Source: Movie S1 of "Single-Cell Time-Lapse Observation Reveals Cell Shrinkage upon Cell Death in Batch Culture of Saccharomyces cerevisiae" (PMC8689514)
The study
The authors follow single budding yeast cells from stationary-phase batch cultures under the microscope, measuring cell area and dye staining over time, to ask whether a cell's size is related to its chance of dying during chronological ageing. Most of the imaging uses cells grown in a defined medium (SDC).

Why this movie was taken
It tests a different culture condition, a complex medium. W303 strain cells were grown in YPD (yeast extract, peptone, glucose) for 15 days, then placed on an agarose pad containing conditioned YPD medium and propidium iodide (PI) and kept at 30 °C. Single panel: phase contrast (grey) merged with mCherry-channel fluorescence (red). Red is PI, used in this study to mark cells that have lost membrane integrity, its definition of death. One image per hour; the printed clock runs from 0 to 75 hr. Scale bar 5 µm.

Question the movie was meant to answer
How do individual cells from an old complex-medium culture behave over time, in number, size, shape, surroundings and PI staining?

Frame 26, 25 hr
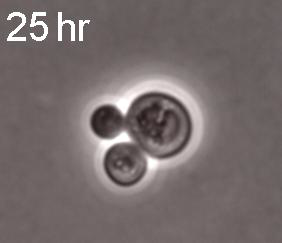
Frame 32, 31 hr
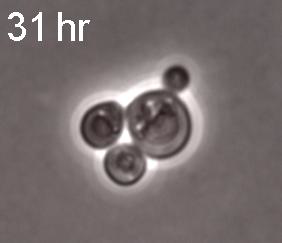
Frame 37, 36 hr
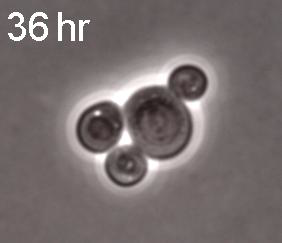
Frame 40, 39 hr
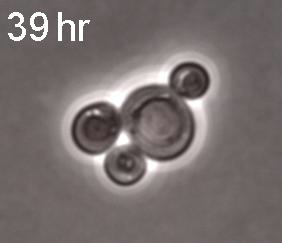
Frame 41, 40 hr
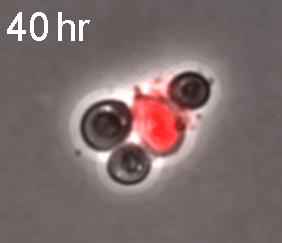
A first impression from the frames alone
A local bulge near the time of a third bud, preceded by a dark arc: failed bud or yielding wall?. Seen: a dark irregular band lies along the vacuole margin from 31 h, before the outline bulges on the same side at 34 h. The band sharpens into an arc by 39 h. The bulge begins about 5 h after the second bud appeared, close to the roughly 6 h between the first two, but it stays broad and forms no visible neck. A jagged projection remains in this region after rupture. Inference: the mother may have started a third cycle and delivered wall-remodelling material without confining it to a bud, leaving a broad weak sector. A passive wall weakness or a bud hidden in depth remains possible. The early arc could be displaced cytoplasm, nucleus or a folded vacuole margin.

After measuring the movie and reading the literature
Old yeast swells between buds, then bursts
One old yeast cell that restarted growth swelled in the gaps when no bud was growing and not while a bud grew, and in its last and longest gap it bulged on one side and burst with no third bud seen.

What cannot be tested comes first. There is one cell, one movie, no z-stack and no marker for polarity, septins, wall or nucleus. Cell-cycle stage and cause are therefore inferred.

The bulge is real. At 33-39 h the mother's upper-left outline moves from 36.8 to 43.9 px, and its excess over a circle fitted to the opposite side rises from 1.9 to 10 px. Edge choice and focus do not explain it. It has no neck and is flatter than the cell's own curve.

Its timing does not point to a failed third bud. A width measure that ignores drift shows the mother enlarging in 3 of 3 windows taken as unbudded (19-23, 26-29 and 33-39 h: 1.82, 0.86 and 1.64 px/h) and in 0 of 2 windows when a bud was growing (-0.35 and -0.38 px/h). The last restart comes within an hour of bud 2 ceasing to enlarge and pivoting. This fits alternation between mother growth and bud growth, with a last, prolonged phase in which no bud was seen. Other sides still crept outward at 23-26 h, so the stall is not complete.

How one-sided the swelling is remains less certain. It is clear in 1 of 3 windows, before bud 1. At 26-29 h rates favour the upper left but the circle excess falls from 4.1 to 3.3 px. After 33 h, registration to the old neighbour puts the one-sided part mostly in a single step at 33-34 h, when bud 2 pivots; from 34 to 39 h the cell then expands about equally on the measured sides. The circle measure disagrees and keeps rising. Roll of the mother may contribute to the step.

The dark arc is visible and sharpens by 39 h, but dark contents were off-centre toward the top or upper left in 25 of 26 frames from 14 h, so it is no specific warning. It probably reflects dark material pressed aside by an enlarging pale compartment, perhaps the vacuole (inference).

At 40 h PI outside the body is strongest over the upper and upper-left side, with a spike there, yet debris lies elsewhere too and the whole outline retracts. The breach site is not shown.

The source paper reports budding and apparent bursting in this movie; its two figures show other conditions. Replicatively ageing mothers are known to linger unbudded, keep enlarging and die. This is one more case of that kind, in one chronologically aged cell, with its hourly course as the only addition.

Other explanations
1) Failed third bud with unconfined wall delivery (first reader): for, the upper-left step comes after two buds and lies between both bud sites. Against, similar upper-left swelling preceded bud 1 and was followed by a normal bud; swelling restarts when bud 2 finishes; the bulge is flatter than the body; 34-39 h growth is on all sides after registration. Untested without polarity or septin markers. About 0.12.
2) Passive yielding of a weak wall sector under turgor: for, paler rim (edge minimum 84 upper left, 57 lower right at 39 h) and strongest PI spill on that side. Against, general growth at 34-39 h; though turgor relieved by a softer bud would also predict stalling during bud growth. About 0.14.
3) Roll or tilt of a non-spherical mother when bud 2 pivots, or a bud hidden in depth: for, the main one-sided step is confined to 33-34 h. Against, width keeps growing 1.48 px/h over 34-39 h. About 0.12 as the main cause of the bulge.
4) Focus, drift or edge artefact: against, stable neighbour radius, a drift-free width measure and four edge settings. About 0.02.

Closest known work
Nearest: PMC6744273 (opened): replicatively ageing mothers die mostly unbudded in G1 and keep growing in volume after the last budding at the earlier rate, so size rises rapidly before death. Same: prolonged unbudded enlargement, then death. Differs: replicative age in microfluidics; the passages read do not describe lytic rupture or a bulge.
PMC6763471 (opened): model and AFM; bud expansion needs a much more extensible bud wall than mother wall, which could account for the mother stalling while a bud grows. Differs: no ageing or rupture in the passages read.
PMC2291192 (opened): septin and G1-cyclin mutants make poorly necked buds or large unbudded cells, the failed-bud rival in mutants.
PMC2894943 (opened): asc1 mutants show wall deformation near bud sites under hypotonic stress, and it cites lysis of budded pkc1 cells. Differs: mutants and stress.
PMC8689514 (source, opened): reports budding and bursting.
Left as new: only the hour-by-hour course in one chronologically aged cell.

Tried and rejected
Rejected after a further check: my earlier claim that the same sector drove all three swelling periods. Registration to the neighbour leaves 34-39 h growth not one-sided, and the circle excess falls at 26-29 h. The first polar plot had unstable centres, replaced by a fixed-centre outline. The dark-ring neighbour fit failed after about 27 h, replaced by an outer-edge fit. The dark arc as early warning was rejected. Breach location was rejected because all sides retract. Daughter 1 control: exposed sectors grow 4.2-5.5 px over 41-75 h, roughly evenly, with no comparable bulge. Ten searches listed no description of repeated one-sector swelling before lysis.

